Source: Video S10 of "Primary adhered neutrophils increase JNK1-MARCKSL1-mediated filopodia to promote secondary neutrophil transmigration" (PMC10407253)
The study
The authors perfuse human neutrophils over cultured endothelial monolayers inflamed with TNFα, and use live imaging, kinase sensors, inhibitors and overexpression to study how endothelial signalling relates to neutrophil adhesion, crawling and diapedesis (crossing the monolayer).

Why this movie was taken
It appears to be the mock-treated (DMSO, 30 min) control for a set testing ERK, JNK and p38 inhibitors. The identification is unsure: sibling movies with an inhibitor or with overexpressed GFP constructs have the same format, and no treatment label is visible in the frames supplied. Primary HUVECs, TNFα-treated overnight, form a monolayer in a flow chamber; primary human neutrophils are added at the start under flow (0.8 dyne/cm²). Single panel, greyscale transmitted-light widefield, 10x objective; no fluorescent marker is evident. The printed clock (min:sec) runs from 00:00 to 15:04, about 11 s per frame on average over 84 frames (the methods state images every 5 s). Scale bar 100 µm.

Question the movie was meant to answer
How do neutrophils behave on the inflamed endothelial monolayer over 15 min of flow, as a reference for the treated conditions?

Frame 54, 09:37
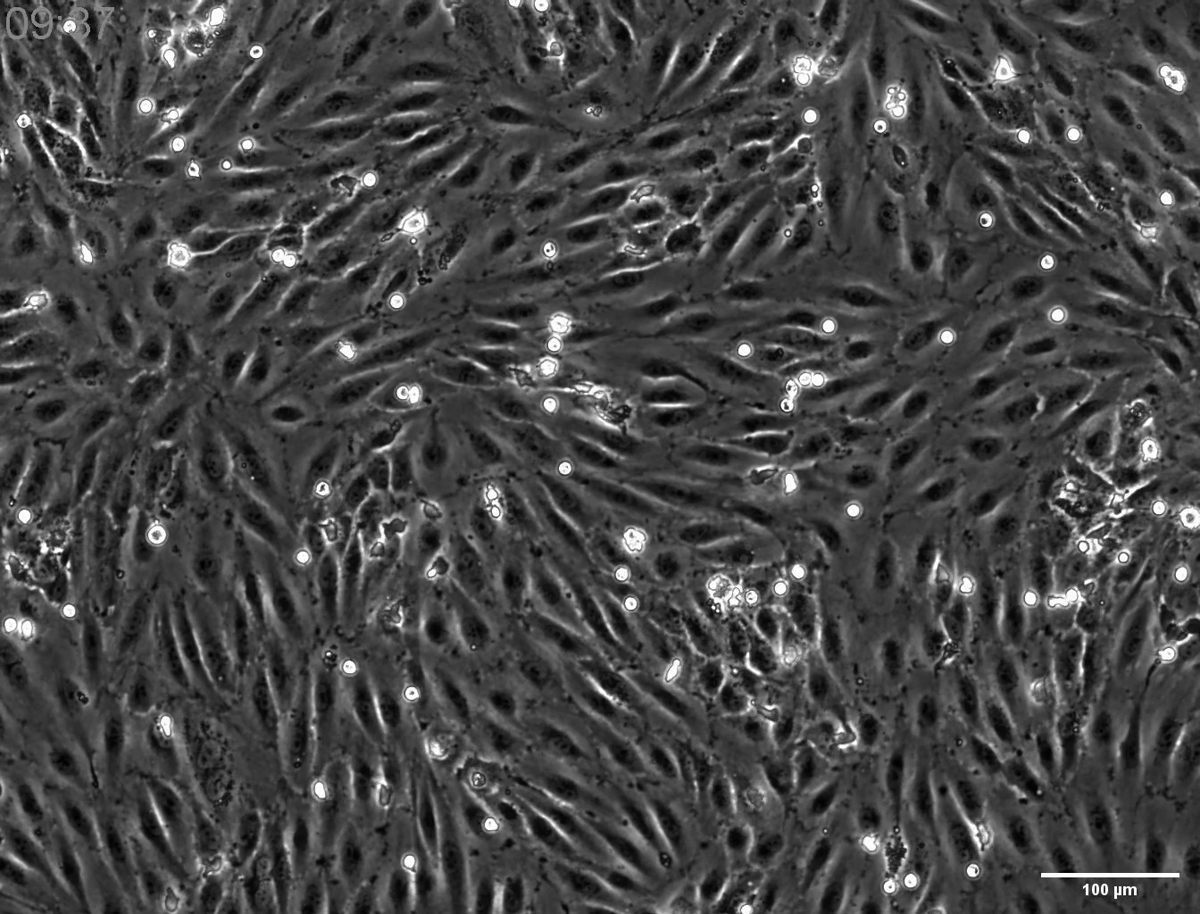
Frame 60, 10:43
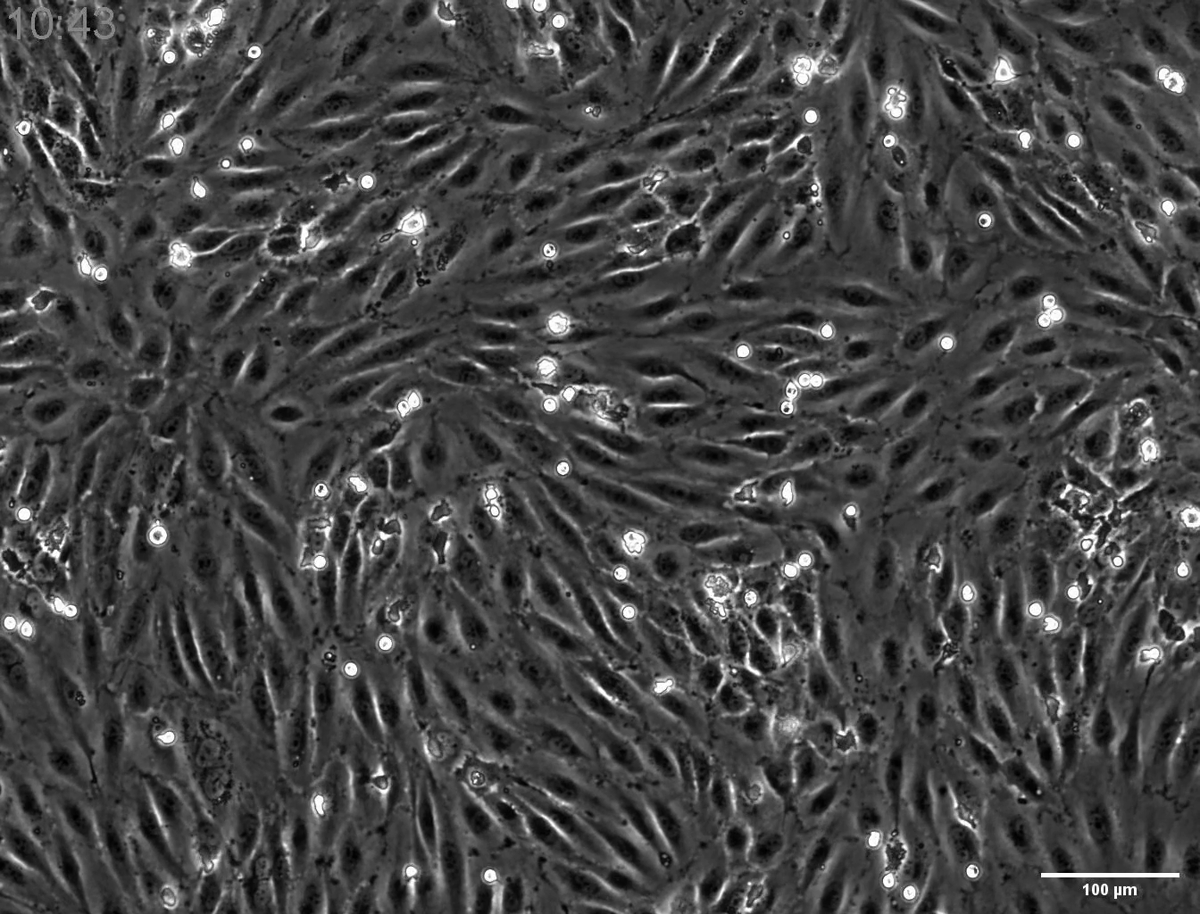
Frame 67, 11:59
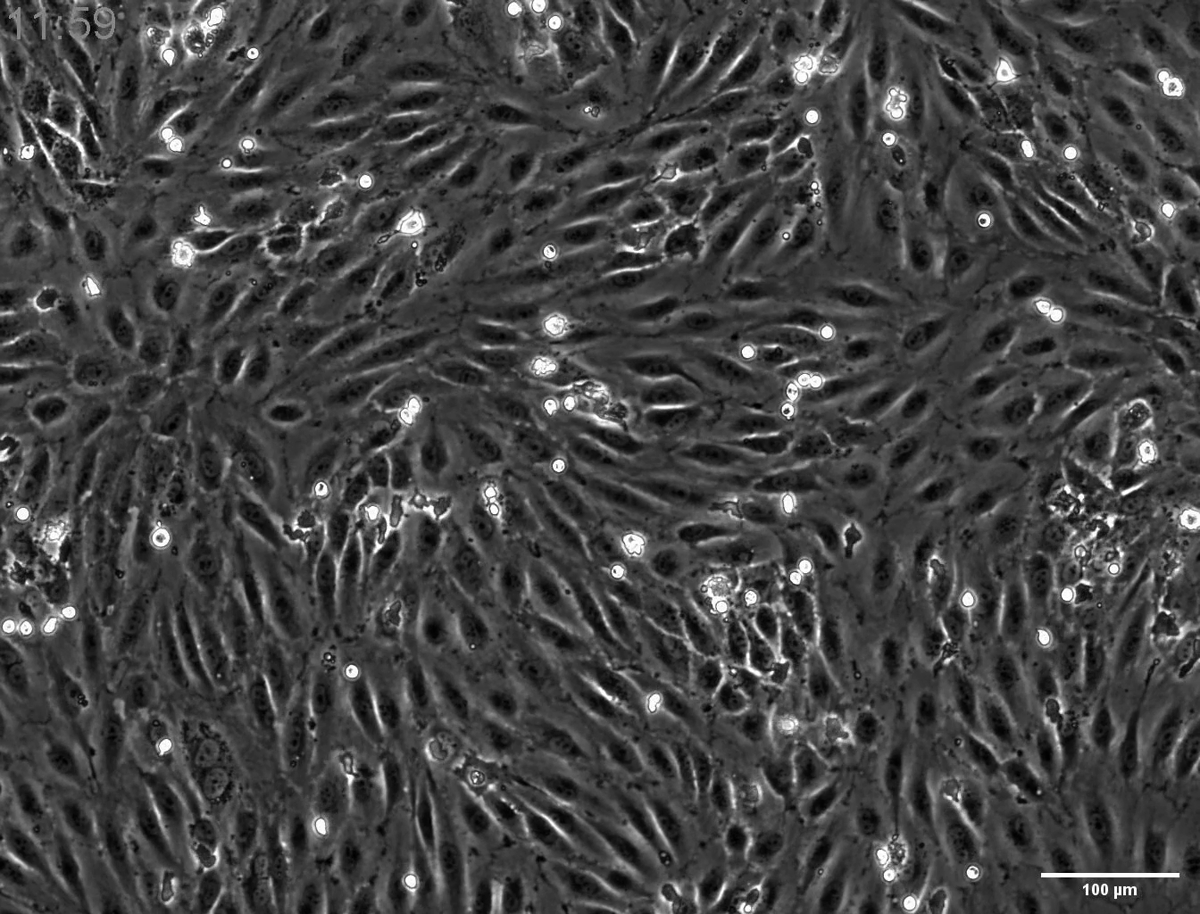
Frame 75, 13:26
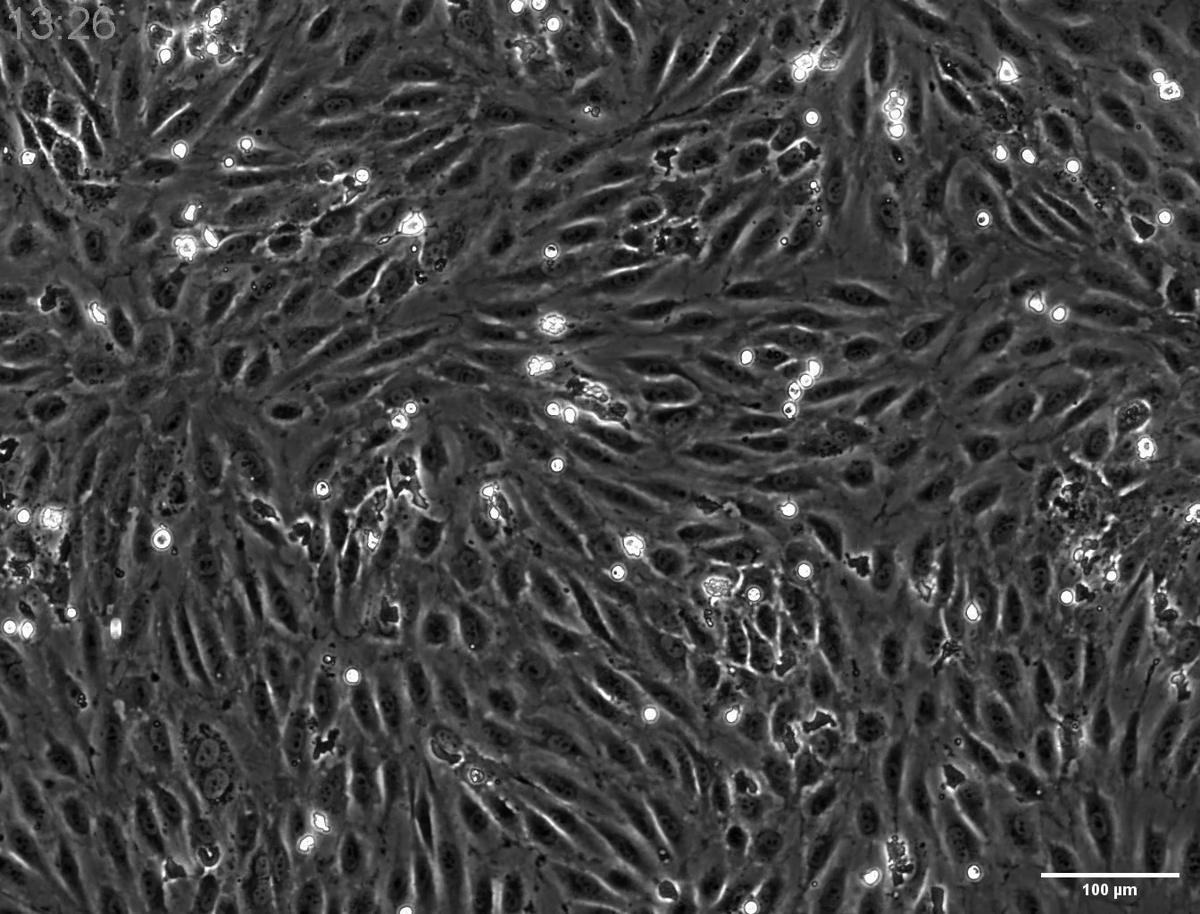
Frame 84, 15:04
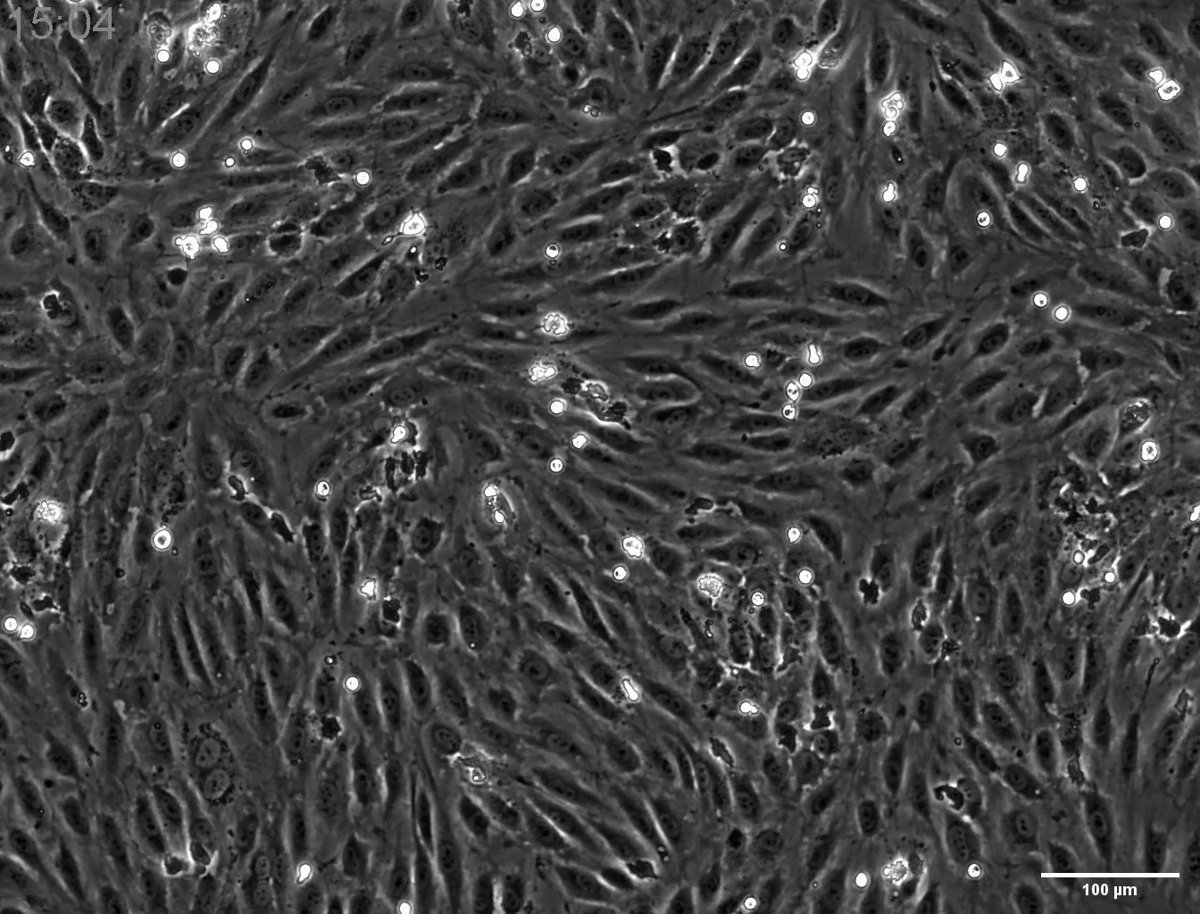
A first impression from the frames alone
Dark cells assemble into a row, reform as a mass, and shift upstream toward held bright cells. Seen: by frames 65-69 several dark bodies form a chain across the flow. From about frame 72 they reshape into a taller mass, which by frames 79-84 lies close to a bright neutrophil group that has stayed nearly in place since early in the run. Inference: cells beneath the sheet may be gathering by neutrophil-to-neutrophil signalling (in tissues, LTB4-driven swarming is known), or following a shared cleft between endothelial cells. A later convergence of cells below on cells above would be unusual, because followers are normally thought to use exits opened from above.

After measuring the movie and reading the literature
Crossed neutrophils gather along an endothelial cell border
After crossing a blood-vessel cell layer, four of four neutrophils followed by hand moved as separate cells into one loose knot along a border between vessel cells; the cause is untested, and no overall pull towards each other or towards the neutrophils still on top was found.

Tests missing first: no junction label exists here, no shuffled-position null was run for axis alignment, and the border-overlap test was weak (73-90% against 70% background). So guidance by borders is my best reading, not a demonstrated cause.

When neutrophils cross an endothelial sheet they turn from bright, round bodies on top to dark, lobed bodies below. The reader saw dark bodies line up, fold into a mass and move upstream towards bright cells, and asked whether they were being called there.

The movement is real. After drift removal, four bodies can be followed from frame 60 to 84. All four move upstream, by 34 to 61 µm. Mean spacing falls from 37 to 21 µm, then rises to 25 µm. They stay separate cells.

The approach to the bright cells is partly something else. The distance closes from 92 to 30 µm, but about 22 µm is the bright group drifting downstream. One of the two bright cells vanishes at frames 76-79 as a dark body appears there; it probably crossed in place.

A shared path fits better. One dark cell had run down the same border in frames 38-46, away from the same bright pair. In frames 55-60 the axis there was near vertical, the way the cells went, though earlier it was tilted by 33 degrees at one end point. In 4 of 4 movies, steps of dark cells follow the endothelial axis (173 steps, 0.41, CI 0.31-0.50), with no average pull to bright cells (136 steps, 0.006, CI -0.11 to 0.13).

Attraction between dark cells is the open question. A small test leaned positive (0.165, CI -0.004 to 0.333, 63 steps), and mmc12 and mmc14 leaned positive in the larger one. Three movies leaned slightly negative, and over five movies the mean was 0.021 (CI -0.054 to 0.098, 266 tracks). Simulation shows that a weak pull could be missed. The group's own steps point to the bright cells (0.83) but hardly to each other (0.06, 16 steps); the first is confounded with the axis.

Gathering was seen in both other places viewed close up, each chosen because a group was visible. Clustering exceeds uniform placement in 2 of 5 movies.

The source paper did not follow neutrophils after crossing, though Fig. 4A shows groups. Nearest known work is random, obstacle-steered crawling below HUVEC (PMC8167051). What remains new is a description of rows and knots below a cultured sheet, not found in four searches. LTB4-receptor blockade with labelled cells would test signalling.

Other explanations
1. Neutrophil-to-neutrophil attraction, LTB4-type swarming: about 15%. For: spacing shrank from 37 to 21 µm; the first, smaller test gave 0.165 (CI -0.004 to 0.333, 63 steps in 4 movies), with main 0.65 on only 3 steps; in the larger test mmc12 gave 0.121 (235 steps) and mmc14 0.221 (23 steps), without CIs. Against: larger test main -0.052 (43 steps), mmc13 -0.09 (58), mmc15 -0.008 (92); all five movies by track 0.021 (CI -0.054 to 0.098, 266 tracks). Simulated walkers score 0.015 with no bias, 0.047 at bias 0.1, 0.118 at 0.2 and 0.455 at 0.8, so weak attraction is not excluded; false tracks would also dilute it. In the group itself cos to the others was 0.06 (16 steps). One group splits and re-forms.

2. Chance meeting in a crowded crossing area: about 12%. Median neighbour distance in the main movie is 61 px against 85 expected for uniform placement, inside the 95% range at its edge (60-109).

3. Attraction to the held bright cells: about 6%. For: group steps point towards them, mean cos 0.83 (16 steps); mmc15 0.296 (10 steps) and main 0.134 (22 steps), both CIs spanning zero. Against: the bright cells lie along the same direction as the axis, so it is confounded; four-movie mean 0.006 (CI -0.11 to 0.13, 136 steps); 1 dark cell moved away from this pair in f38-46; 1 knot in mmc12 formed away from bright cells.

4. One or two spread cells, or retracting endothelium: under 3%. Four outlines were followed.

5. Drift, focus or splice artefact: under 3%. Drift under 2 px against 34-61 µm moves. Darkening after f70 may be partly focus; not separated.

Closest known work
Nearest: PMC8167051 (opened, passages). Same laboratory, HUVEC, neutrophils filmed at about 11 s per frame. Basolateral crawling is fast, often turning, random, with limited net displacement, and steered around focal adhesions. Same: shape-changing neutrophils wandering below the sheet along permitted paths. Left as new: several such cells forming a row and then a knot; not found in the passages read.

PMC9672103 (opened, passages): in mouse venules, directed abluminal motility along pericyte processes to mast cells creates exit hotspots. Same: crossed neutrophils converge below endothelium. Differs: in vivo, with pericytes and mast cells.

PMC8202084 (opened, passages): subendothelial tracking on TNF-treated HUVEC; control cells move away from the crossing site. No clustering in passages read.

PMC10503216 (opened, passages): cells white and round above, black and spread below; 50% crawl against flow, on top. Differs: apical crawling.

PMC6303217 and PMC7372224 (not opened; abstracts only): CXCL1 supports sub-endothelial crawling; LTB4 swarming in tissue.

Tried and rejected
- First automatic tracker: 18 moving dark bodies in the main movie and 3 usable steps for attraction; loosened and a fifth movie added. Some tracks are probably nuclei or debris.
- Border-overlap test: weak, background already 70%.
- Nucleus-template drift check: failed.
- Upstream bias of crossed cells: none.
- Clustering against uniform placement: tighter than the 95% range in 2 of 5 movies (mmc13, mmc15); within it in 3 of 5 (main at its edge, mmc12, mmc14). Uniform placement ignores uneven crossing sites.
- Not run: shuffled-position null for the axis test; per-movie CIs in the larger attraction test; comparison between treatments (one movie each).

